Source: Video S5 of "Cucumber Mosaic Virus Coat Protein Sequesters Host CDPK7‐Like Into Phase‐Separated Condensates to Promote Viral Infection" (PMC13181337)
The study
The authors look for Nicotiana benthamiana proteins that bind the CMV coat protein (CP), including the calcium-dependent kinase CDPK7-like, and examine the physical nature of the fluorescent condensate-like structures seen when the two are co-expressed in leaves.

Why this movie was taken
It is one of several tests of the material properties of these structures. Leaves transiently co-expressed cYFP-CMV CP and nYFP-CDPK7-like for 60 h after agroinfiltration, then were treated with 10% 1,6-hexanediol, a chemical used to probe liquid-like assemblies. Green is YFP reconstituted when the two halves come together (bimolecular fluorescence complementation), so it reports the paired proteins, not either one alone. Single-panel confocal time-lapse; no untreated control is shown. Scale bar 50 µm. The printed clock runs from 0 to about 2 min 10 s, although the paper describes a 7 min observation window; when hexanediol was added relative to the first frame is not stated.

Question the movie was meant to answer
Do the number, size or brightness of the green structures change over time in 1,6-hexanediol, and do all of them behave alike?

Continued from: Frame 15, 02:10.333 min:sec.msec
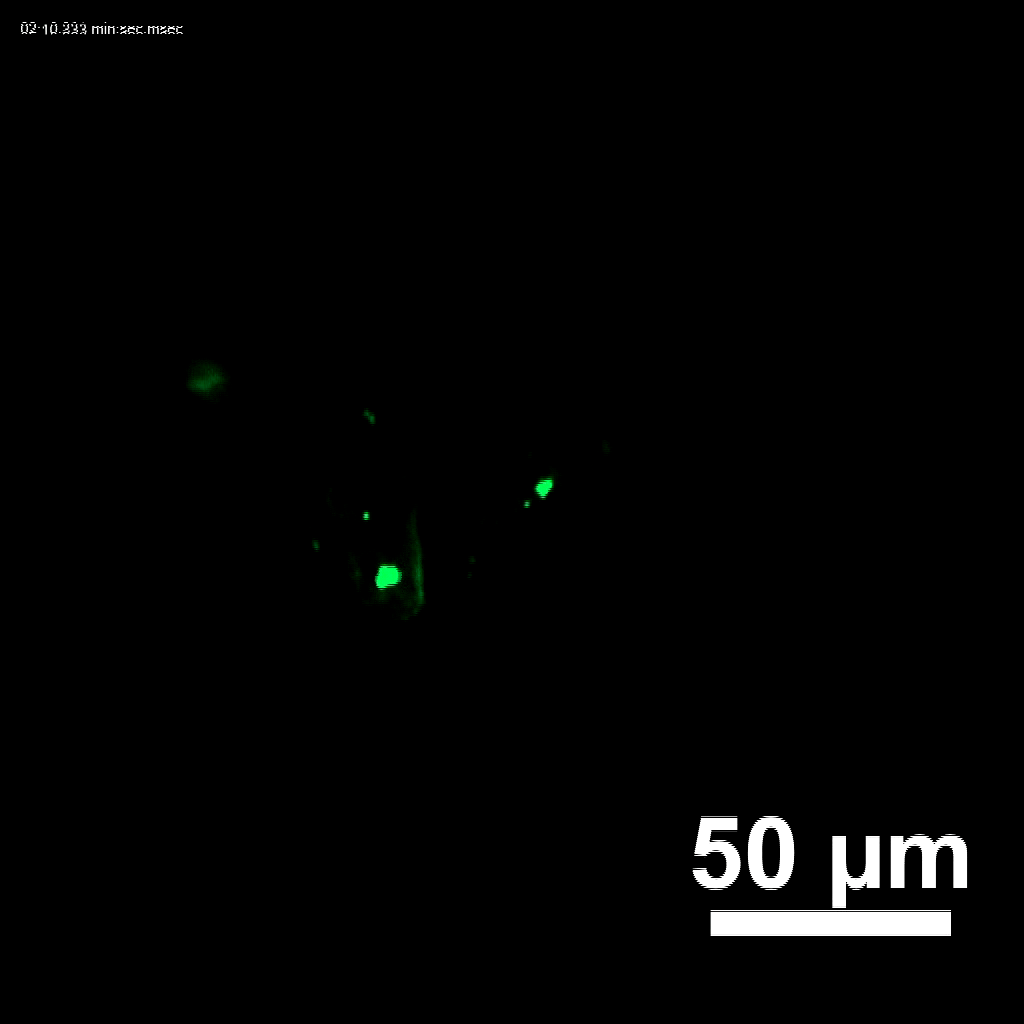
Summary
In these leaf cells the CMV coat protein and CDPK7-like meet, rejoin split YFP and gather into bodies of very different sizes, with a weaker pool around the edge of one cell lobe. At 0 s two angular bodies, about 5.6 and 3.8 µm across, stand among roughly ten smaller puncta and clusters. For 40 s little is lost beyond the faintest signal; then the loss quickens. By 2 min 10 s the edge puncta and far cluster are almost gone, the two most persistent small puncta are at about half, and both large bodies have lost nearly a quarter of their outlined area. The movie does not end there: its clock runs to 10 min. By about 3 min 30 s all the small puncta have vanished, and the peripheral pool follows within seconds. The second large body fades out by about 5 min 50 s. The lobe body stays saturated until about 5 min, then halves roughly every 42 s, is a faint spot at 7 min and is gone by about 8 min 30 s, leaving an empty field. I saw no fusion, splitting or rise in surrounding signal. The large bodies fade late but do not survive, so the movie gives no firm evidence that they are solid.

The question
Partly answered. Number, outlined size and brightness all fall, and every structure is lost within the recording. They differ in timing: weak puncta first, compact puncta next, large bodies last. Compare 0 s, 2 min 10 s, 3 min 30 s, 5 min and 8 min 30 s. The final loss is what dissolution of liquid-like assemblies by hexanediol could produce, but the cause is not shown. The pool and the unassigned oval vanish too, with no visible release. Once below saturation, the lobe body dims at a nearly constant width of about 3.4 µm rather than shrinking away, as bleaching, quenching or loss of focus could also do. Against bleaching alone, the proportional loss of the small puncta accelerates and differs between puncta of similar starting brightness. In companion movies with no stated hexanediol, many bodies, pools and moving puncta remain after about 5 min and 120 scans, although some dim bodies fade and the laser settings may differ. A mock-treated leaf at the same settings and a known time of addition are needed. Even clear dissolution would report weak hydrophobic contacts rather than prove liquid phase separation (PMC9758202).

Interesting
1. Small assemblies differ among themselves. The paired punctum starts larger and about as bright at its peak as the compact punctum above the lobe body, yet falls to a fifth while the other keeps half. They may differ in composition, age, depth or drug exposure; fairly sure of the difference, unsure of the cause. Test with unsaturated z-stacks and a mock-treated control.

2. The assemblies keep their spacing, apart from a shared drift of about 1 µm or less in the first 2 min, whereas in the companion movies many small puncta move over a micrometre in 10 s and bodies fuse or split. Streaming may have stopped under hexanediol, which affects the yeast cytoskeleton (PMC10376917). Fairly sure of the immobility, not of the reason. Test by imaging before and after addition with actin and ER markers, plus latrunculin.

3. The material state may be mobile rather than solid. In the companion leaf FRAP movie a bleached body recovers from about a quarter to about half of its starting signal in 5 min, although a neighbour outside the bleached spot loses nearly half. This suggests substantial exchange in that body. Moderately sure; test with FRAP on large and small bodies before and during hexanediol.

4. Pairs line the lobe's edge, and one flank outlasts the other. Some CDPKs reach the plasma membrane through myristoylation (PMC3668125), so this could be a membrane-bound pool. Low confidence, because thin cytoplasm looks alike. Test with a plasma-membrane marker and plasmolysis.

